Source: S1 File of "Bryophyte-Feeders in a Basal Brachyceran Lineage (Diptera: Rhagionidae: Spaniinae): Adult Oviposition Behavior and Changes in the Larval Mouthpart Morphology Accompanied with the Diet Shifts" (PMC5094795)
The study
The authors describe the biology, larval mouthparts and adult egg-laying of flies whose larvae feed on mosses and liverworts (Spania, Litoleptis, Ptiolina), and compare them with related flies using a molecular phylogeny.

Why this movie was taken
It records a live first-instar larva of Spania sp. (species not determined), seen from its ventral side, so that mouthpart movements can be analysed during feeding. These larvae are thallus-miners: they live and feed within the flat body (thallus) of the liverwort Pellia endiviifolia. First-instar larvae are pale yellow and 0.5–0.8 mm long. For final-instar larvae the paper describes a dark brown head capsule with conspicuous eyes on its anterolateral margin. Single view in natural colour, with no fluorescent marker; no genetic or drug treatment is mentioned. Nothing in the frames is labelled. No clock or scale bar is visible; frame interval, playback speed and magnification are not stated.

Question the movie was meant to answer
How do the head and mouthparts move while the larva feeds, and what happens to the plant material around and inside it?

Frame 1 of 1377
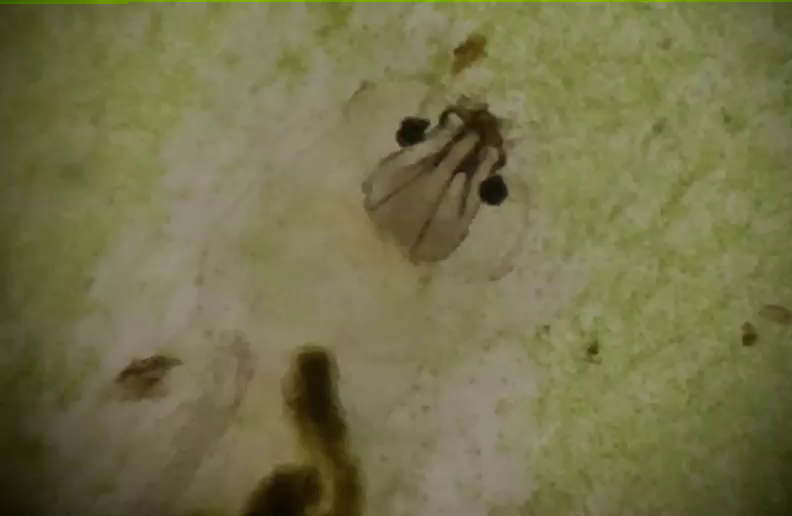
A first-instar *Spania* larva, seen from below, sits inside the living thallus of *Pellia endiviifolia*, with its head against green tissue and a paler zone around and behind its body. That pale zone is probably a mine where it has already removed or emptied chloroplast-filled cells, although its clear body and a thinner thallus could also contribute.

The hardened mouthparts form a dark brown cluster at the front of the head. Slender rods, probably tentorial rods like the pair described in a fossil relative, fan backward from them through a translucent capsule, and probably brace it and anchor muscles. Two black pigmented eyes flank the capsule, and the faint curved outlines beside it are probably the soft thorax. In related tabanomorph larvae the head is reduced and retractile, and sickle-shaped mandibles work in a vertical plane [PMC4067894]. In *Drosophila* larvae, protractor muscles tilt the head and dilator muscles of the pharynx pump food in [PMC4529123]; this larva may do something similar.

Farther back, a dark, bent olive-brown tube with a blunt front end is most likely the midgut, packed with plant matter from earlier meals. No comparably dark food marks the path between head and gut, so any material passing there now is sparse or pale. The movie can test how head strokes open cells and whether their contents then travel down this path. One still frame cannot show whether the larva is feeding or resting.

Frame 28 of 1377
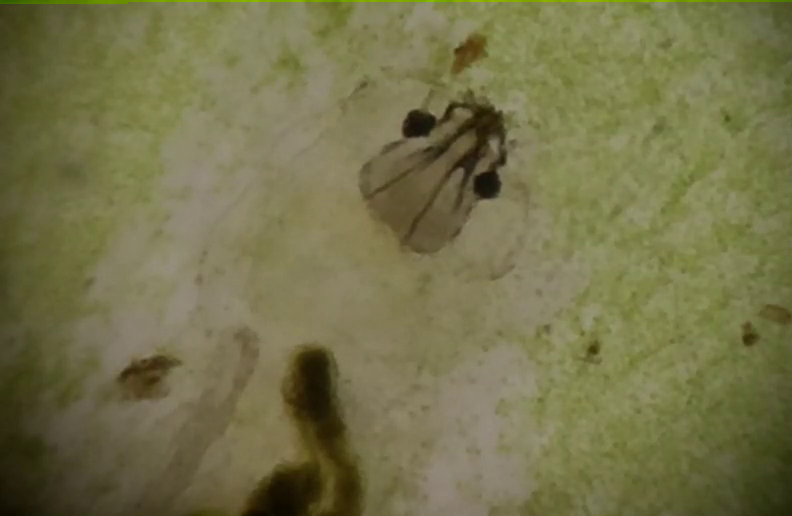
The larva makes one small push of its head into the thallus and turns it at the same time, by about five degrees. The rear margin of the capsule shifts by less than a tenth of head length, partly forward and partly to one side, mostly early in the interval, while the mouthpart tips stay pressed against the green tissue. The soft thoracic outline and the dark midgut barely move, so the head is moving within the body rather than the larva crawling. Thoracic muscles, perhaps aided by body-fluid pressure, probably drive it, pulling a little harder on one side.

The eyes also draw together by about a tenth of their spacing and the mouthpart cluster looks more spread. This suggests that the capsule tilts and the mouthparts rearrange as they load against cell walls, though a small focus change could add to it.

No *Pellia* cell visibly empties, and no green material enters the path to the midgut. This looks like pressing or the start of a stroke; ingestion is not yet shown.

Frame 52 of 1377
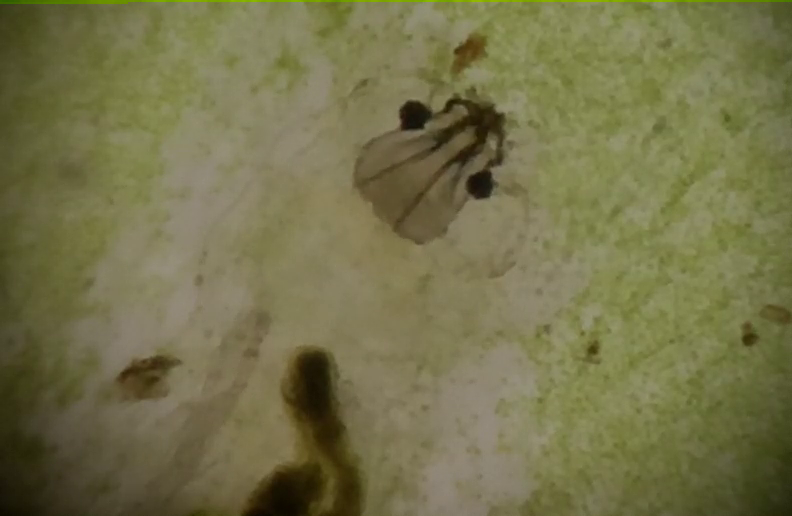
The larva is now levering its head, swinging the capsule sideways by a few degrees around mouthparts that stay lodged at the edge of the green tissue. The rear margin swings away from the midline and a little forward, the line between the eyes turns with it, and most of this happens late in the interval. The rods swing with the capsule, and the short branch beside one eye fades, so the head probably rolls or tilts slightly too. Unequal pull of the left and right thoracic muscles would produce this, perhaps working the mouthparts against a cell wall.

Earlier in the interval, a pale tube beside the midgut slides toward the head while the midgut's blunt end stays almost still. It may be a salivary gland, carried by body-wall contraction or shifting body fluid, but its identity is uncertain.

No *Pellia* cell visibly opens or loses its green contents, and nothing dark moves toward the midgut, so this shows head work without evidence of swallowing.

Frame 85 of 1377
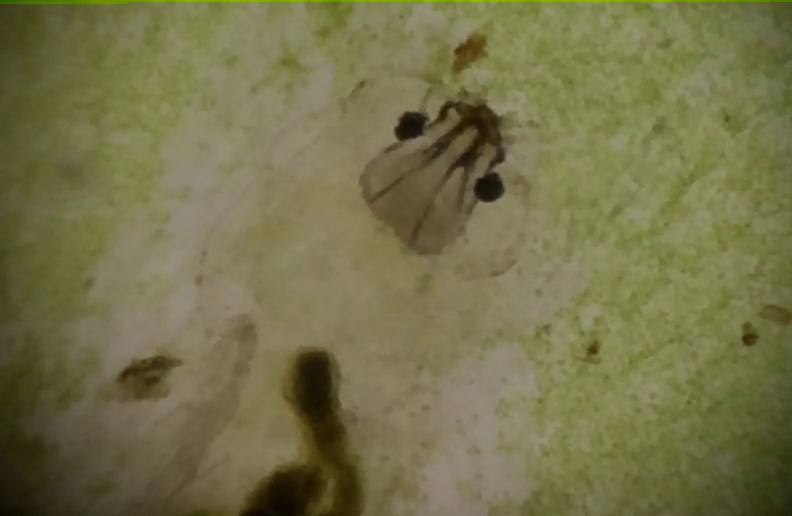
The larva ends its forward press and begins a return stroke. The capsule first edges slightly farther toward the tissue, pauses, then draws back and swings the other way from that small push. The mouthpart tips stay near the same cells while the rear margin and rods turn around them by roughly ten degrees, mostly in the last third of the interval. This fits retractor muscles pulling unequally on a head whose mouthparts act as a pivot, whether gripping a wall or simply braced against it.

The eyes spread apart and a short branch beside one eye becomes clearer, so the capsule is probably also tilting or rolling, undoing some of the earlier change. The pale tube shifts a little sideways and back late on, as the head withdraws, while the midgut tip stays put. That coupling suits a soft organ moved by body fluid or attached tissue, but does not settle whether it is a salivary gland.

*Pellia* cells ahead show no clear loss of green, and no visible food bolus crosses to the midgut.

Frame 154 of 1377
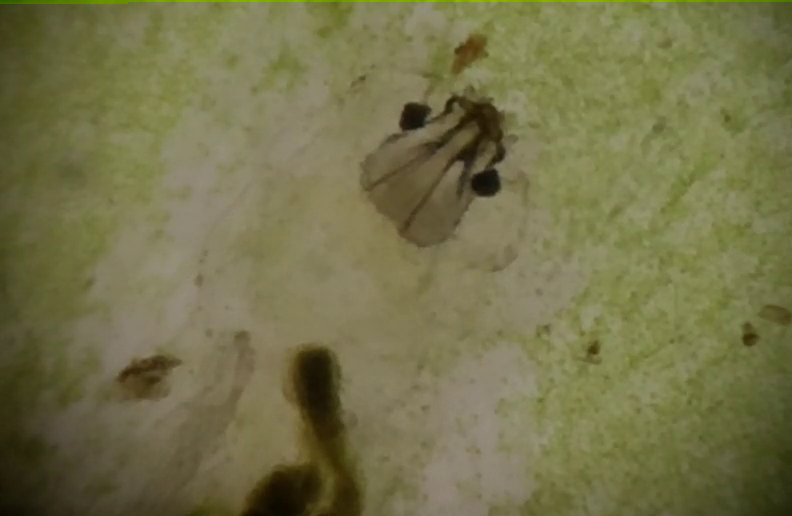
The larva runs another small working cycle with its head, so the press and return seen earlier now look like a repeated action. The capsule draws slightly farther back at first, then slides forward and ends a little deeper than it started, turned by a few degrees late on. The mouthparts stay at nearly the same cells throughout, still acting as a brace or pivot.

The eyes draw together by about a sixth of their spacing, hold briefly, then spread again. Muscles may be pulling the soft sides of the head inward against the rods, or the head may be rolling; this view cannot separate the two.

The pale tube slides backward early and stays there while the head advances. It therefore does not simply follow each head stroke, and body fluid or its own muscles may move it. The midgut tip creeps forward only slightly.

No *Pellia* cell clearly empties and no visible bolus passes backward; swallowing of clear sap would go unseen.

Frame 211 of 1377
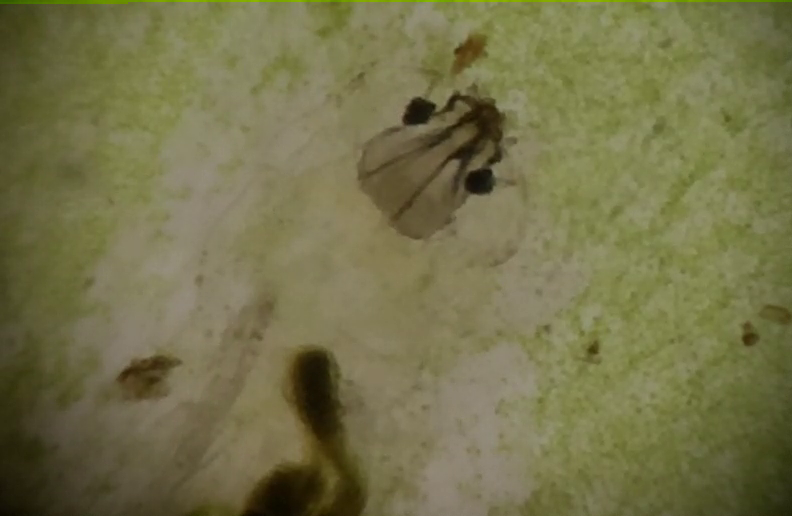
The larva now makes two short head strokes in succession, so this looks like a rhythm and not single pushes. The capsule's rear margin moves forward early, slips partly back, then advances again late, turning by about five degrees while the mouthparts stay braced at the same cells. The eyes draw together by about a tenth of their spacing after the first advance, spread as the head slips back, and begin to close again with the second. That timing suggests that protraction comes with a squeeze or roll of the head. Alternating protractor and retractor muscles probably drive it, working the mouthparts against a wall.

The pale tube slides forward by more than a quarter of a head length, quickest at first, and does not reverse between strokes. This strengthens the case that slower body-fluid or body-wall movements shift it. Dark specks near its front could be gland cells or contents; its identity remains open.

The midgut tip stays nearly still. No *Pellia* cell visibly empties and no bolus passes backward, so the rhythm alone does not show ingestion.

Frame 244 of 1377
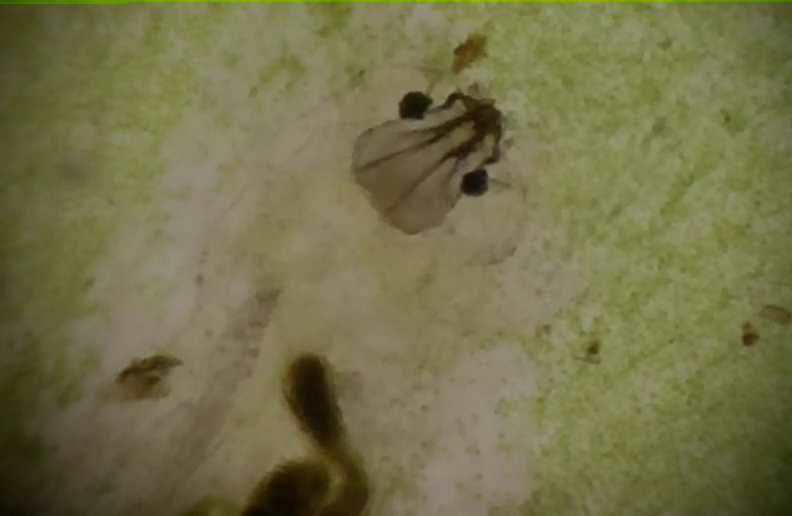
The larva pauses its forward strokes and then levers its head sideways, while its midgut makes a small movement of its own. The capsule holds nearly still at first, with the eyes drawing slightly together. Late in the interval the rear margin swings a few degrees around the still-lodged mouthparts and the eyes spread by about a tenth. One rod fades toward its rear end, so the capsule is probably also rolling or tilting. Because this spreading accompanies a swing and not a clear withdrawal, eye spacing is not a simple readout of protraction and retraction.

The midgut's front end draws back by roughly a twentieth of a head length before the swing, then largely stays there, while the pale tube creeps forward. Opposite movements rule out simple whole-body sliding; gut-wall muscle or shifting body fluid could pull the midgut back.

No bolus reaches the midgut and no *Pellia* cell visibly empties, so this gut movement is not evidence of swallowing.

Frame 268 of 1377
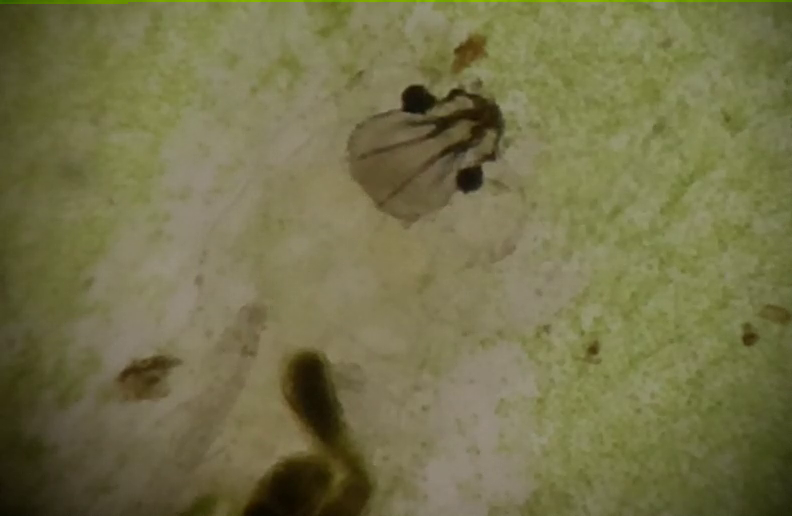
The larva keeps levering its head around the mouthparts, with little forward drive. The capsule stays nearly still at first, then the rear margin and the line between the eyes turn together by about five degrees, steadily rather than in one jerk, while the mouthpart tips stay at the same *Pellia* cells. Eye spacing hardly changes, so the head can turn without the squeeze or roll that went with earlier strokes. The rod that had faded toward its rear end is distinct again, suggesting that the last roll or tilt is partly undone. Unequal left and right thoracic muscle pull remains the likeliest driver.

The pale tube draws back by about a sixth of a head length once the swing is under way, and its front end looks blunter. The midgut tip, if anything, edges slightly forward, so the two organs again move independently. Shifting body fluid or slackening of the tube could explain this.

No cell visibly loses its chloroplasts and no bolus moves toward the midgut, so ingestion is still unproven.

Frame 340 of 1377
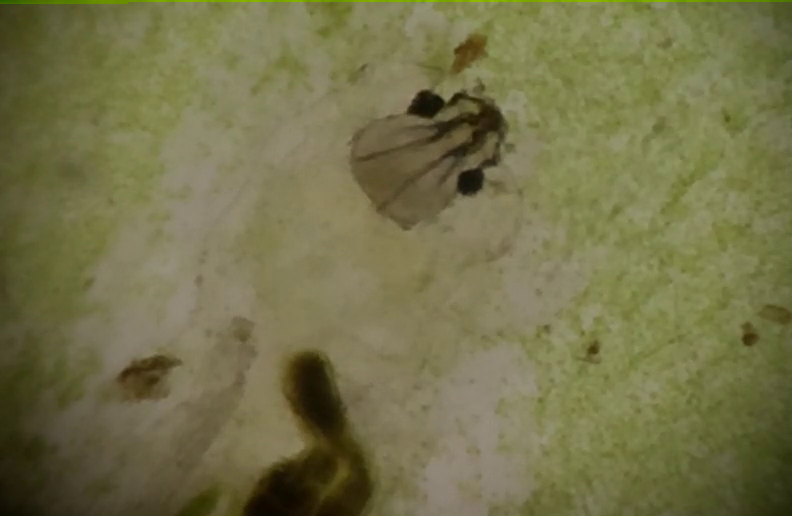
The larva runs another brace-and-release cycle with its head. The rear margin rocks a few degrees back and forth around mouthparts that stay at the same *Pellia* cells. The eyes close a little, spread by nearly a tenth near mid-interval, then draw together by about a tenth, as the mouthpart cluster loosens into more separate dark pieces. The eye nearer the midline of the mine does most of this last approach, shifting toward the mouthparts. That fits a head roll or a pull on the soft side of the head, with the mouthparts probably spreading against a wall.

The pale tube retracts by about an eighth of a head length, mostly in the first quarter of the interval, then stays nearly still while the head rocks. Its front ends in a narrow knob. A faint grey patch on the midgut's other side also slips back and fades. These could be paired salivary glands moving together, though this remains a guess.

The midgut tip holds still while its bend thickens slightly, perhaps from gut-wall contraction. No *Pellia* cell visibly empties and no bolus passes backward.

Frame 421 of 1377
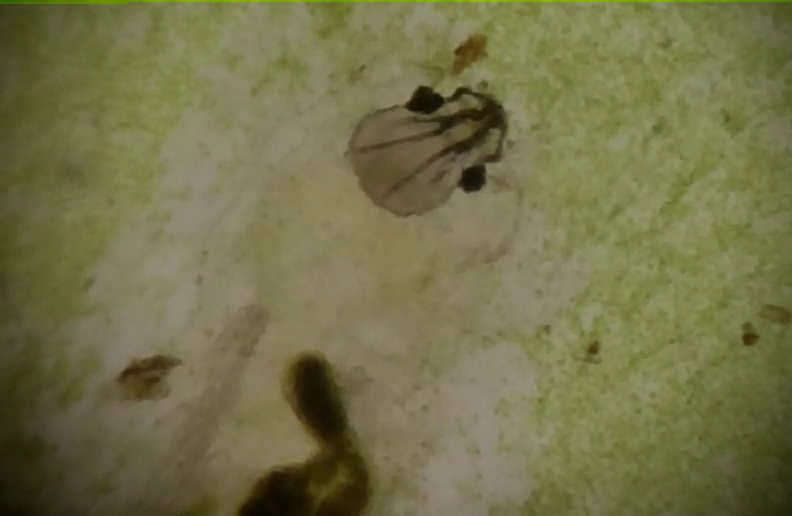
The larva completes another brace-and-release cycle, then swings its head through a slow turn. The eyes first spread by about a tenth while the mouthpart cluster tightens, then draw back together as its pieces separate again. This repeats the pairing seen last time, so mouthpart opening and eye approach may belong to one movement, though a head roll could produce both.

From mid-interval the capsule's rear margin swings about five degrees around mouthparts still at the same *Pellia* cells. Its angular rear corner becomes rounded, suggesting that the thin capsule flexes or rolls under uneven muscle pull.

The pale tube slides forward by about a seventh of a head length, mostly during this turn, and its knobbed end fills out into a smooth tip. A faint patch beside the midgut's other flank is visible again, modestly favouring paired glands that body fluid or body-wall contraction moves together.

The midgut tip barely shifts, no cell clearly loses its chloroplasts and no bolus crosses to the gut, so swallowing remains unproven.

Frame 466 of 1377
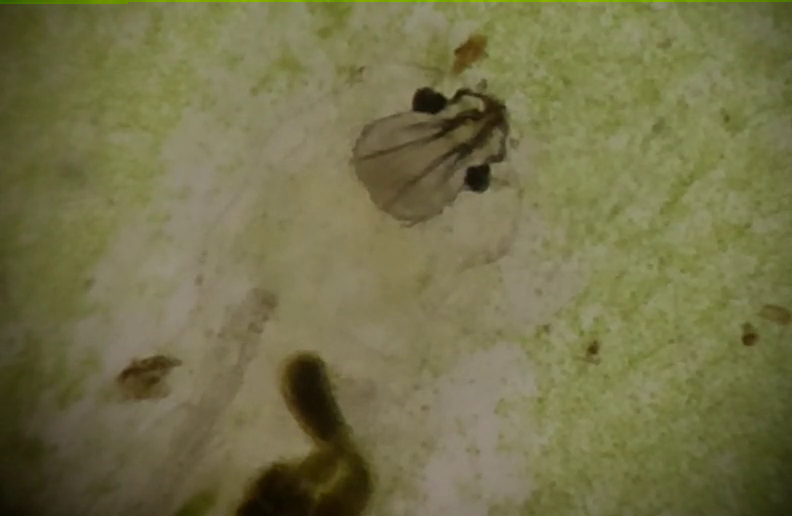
The larva ends its slow turn and lets its head drift back a little, by no more than about three degrees, around mouthparts still lodged at the same *Pellia* cells. The capsule's rear margin eases back the way it came, while both eyes shift slightly toward the tissue with almost no change in spacing. That again separates turning from the eye approach seen in brace-and-release cycles. The rounded rear corner becomes angular and the rod nearest one eye grows more distinct, so the thin capsule is probably rolling or flexing reversibly as uneven thoracic muscle pull relaxes.

The pale tube slides forward by about a tenth of a head length, fastest early. Its front end narrows and looks beaded, with dark specks. The beading could be gland cells or wall folds, so its salivary identity remains a guess.

The midgut tip leans only slightly. The cells just ahead lose no chloroplasts; if anything the thallus there becomes a denser green, as if the mouthparts were drawing or pressing tissue together. No visible bolus travels to the gut, so this still shows mechanical work without demonstrated swallowing.

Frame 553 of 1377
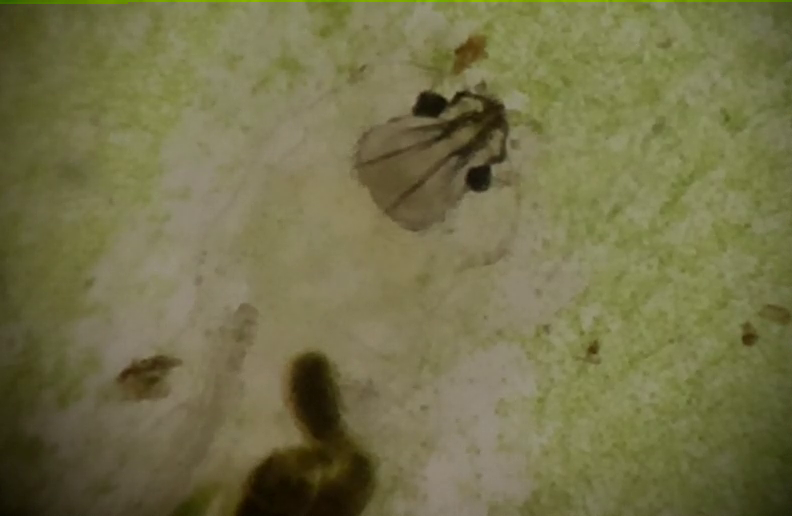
The larva's work now visibly changes the thallus. Green tissue keeps thickening beside the mouthparts, its light absorption rising by about a tenth, and from about two thirds of the way through a narrow green strip runs from the mouthparts to the edge of the mine with a pale spot on its outer side. The mouthparts have probably caught a strip of wall or cell layer and drawn it toward them, though I cannot resolve single cells.

The head itself is almost braced still. The capsule eases back only a few degrees and the eye spacing hardly changes, so a steady hold, not a stroke, accompanies the pulling.

The pale tube stays put early, then shifts back and away from the midline by about a sixth of a head length and stays withdrawn. The faint patch beside the midgut does not retreat with it, which weakens my earlier suggestion of paired glands moving together.

The midgut's front lobe gradually swings more upright, and the food-filled bend behind it broadens. Gut-wall contraction or body-fluid pressure could be reshaping it and moving its existing contents locally. No bolus arrives from the head, so swallowing remains unproven.

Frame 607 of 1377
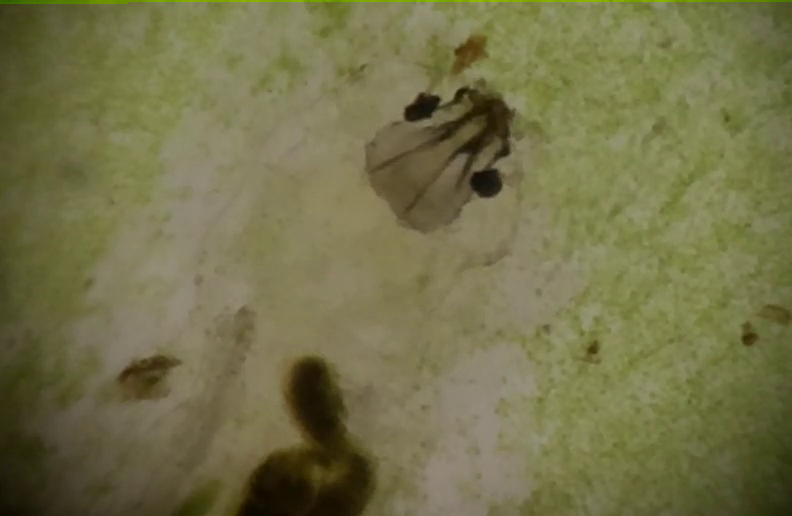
The larva drives its mouthparts through two quick brace-and-release cycles at the same *Pellia* cells. The eyes spread by about a tenth early on, draw back together for a longer hold, then spread again at the end. Each time they spread, the mouthpart cluster packs tighter, its brown central piece covering the front, and its side pieces stand apart again when the eyes approach. This repeated pairing strengthens the idea that one muscle action links the two.

By the end the mouthparts reach slightly farther into the tissue, while one eye has slipped back and the other outward. The eyes therefore probably sit on flexible sides of the head that shift against the rod-braced capsule, so roll alone is a weaker explanation. This spreading during an advance also corrects my frame 211 suggestion that protraction comes with eye approach.

The pale tube stays withdrawn and the midgut tip barely recedes, so neither follows these cycles. As the first stroke begins, the green strip at the mouthparts loses its clear outline and leaves a green clump just ahead, so the strokes are probably tearing or releasing caught tissue. No bolus passes backward and swallowing remains unproven.

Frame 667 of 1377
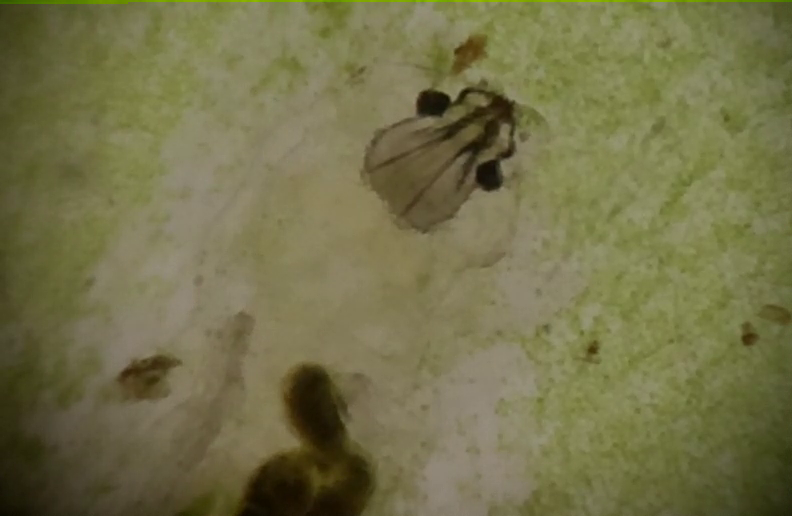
The larva closes one brace stroke and then holds it, pulling the soft sides of its head inward while the capsule stays almost still. The eyes draw together by about a tenth early on, and the packed mouthpart cluster opens into separate dark pieces. Both then largely persist. Because the rear margin hardly turns or slides, this is the clearest sign so far that the eyes ride on flexible flanks moving against the rod-braced capsule, with little need for a head roll.

During this hold the clump of green tissue at the mouthparts takes on a smooth, convex rim, and the thallus beyond the rim begins to pale late on. The rim could be a cell wall or cell layer bulging in the mouthparts' grip as it separates from its neighbours.

The pale tube sways toward the midline and broadens, then slips back late. The midgut tip recedes, advances part way, then recedes again, and a green patch beside its bend drops from view. This late shared withdrawal, with the head held, suggests contraction or fluid shift farther back. The faint patch on the midgut's other flank becomes clearer meanwhile, which again argues against paired organs simply moving together.

No bolus passes backward.

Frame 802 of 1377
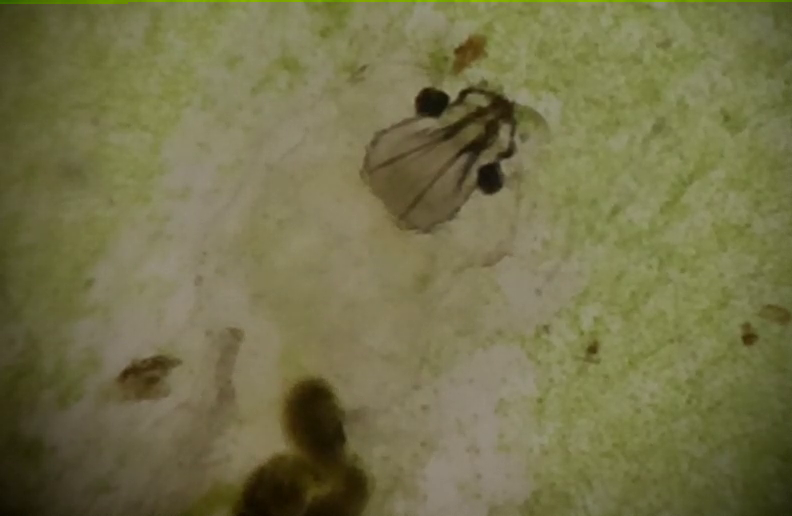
The larva holds its head almost still while a gap opens in the thallus beside its mouthparts. In the first third of the interval the tissue beyond the curved rim loses its green and a pale area about a sixth of a head length across appears and stays, while thallus farther away does not change. The rim then flattens into a darker wedge and bulges out again near the end. A flexible cell layer has probably been pulled away from its neighbours, or a cell opened, but I cannot see contents escape.

Meanwhile the midgut region moves forward and back three times, about every 45 to 50 frames, ending nearly a tenth of a head length farther back with a shorter, broader front lobe. The pale tube sways toward the midline with the midgut's later advances and away as it recedes, so rhythmic body-wall contraction or shifting body fluid probably drives both. Head strokes cannot set this rhythm, because the head is quiet.

A faint green haze appears just ahead of the midgut tip in the later withdrawals and at the end. It could be fresh food entering, gut contents pushed forward, or thallus showing through. It was not seen travelling from the mouth, so it hints at feeding without proving swallowing.

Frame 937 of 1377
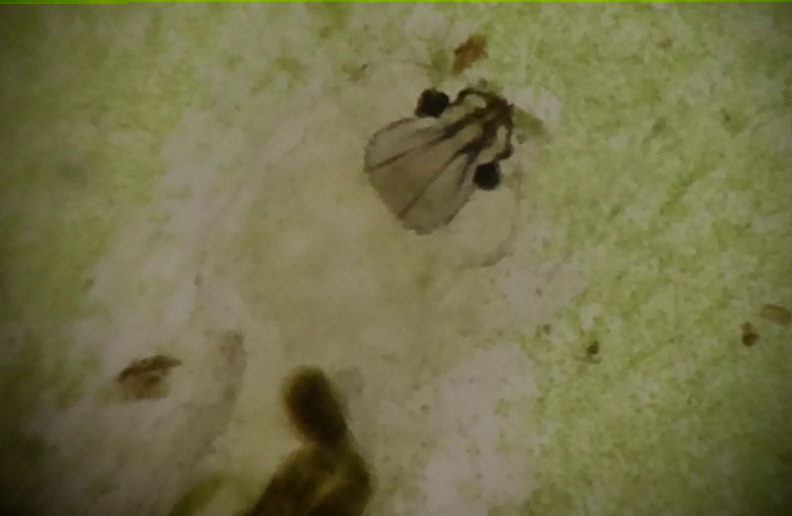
The larva keeps its mouthparts on the same piece of *Pellia*, and the pale gap already open in the thallus grows: from mid-interval it spreads back until it meets the mouthparts, and the curved rim flattens to a dark wedge. Green pigment next to the mouthparts drops by more than a tenth, while the surrounding thallus does not darken in compensation. That favours removal, or withdrawal of tissue under the head, over simple pushing aside, but I cannot see contents escape. The capsule hardly turns, and the eyes end about a twentieth closer, so the larva does this with its head nearly fixed and without a large push.

The midgut front lobe keeps rocking, advancing three times with two withdrawals between, and finishes narrower and more tilted, as its bend opens and a lighter green loop appears alongside. Gut-wall contraction or body-fluid pressure is probably straightening the food-filled tube; the loop may hold fresher, less compacted food. The haze ahead of the midgut vanishes when the lobe advances, returns when it recedes, then fades. That favours displaced tissue over incoming food, which weakens my feeding hint at frame 802.

No bolus crosses from head to gut, so swallowing is still unproven.

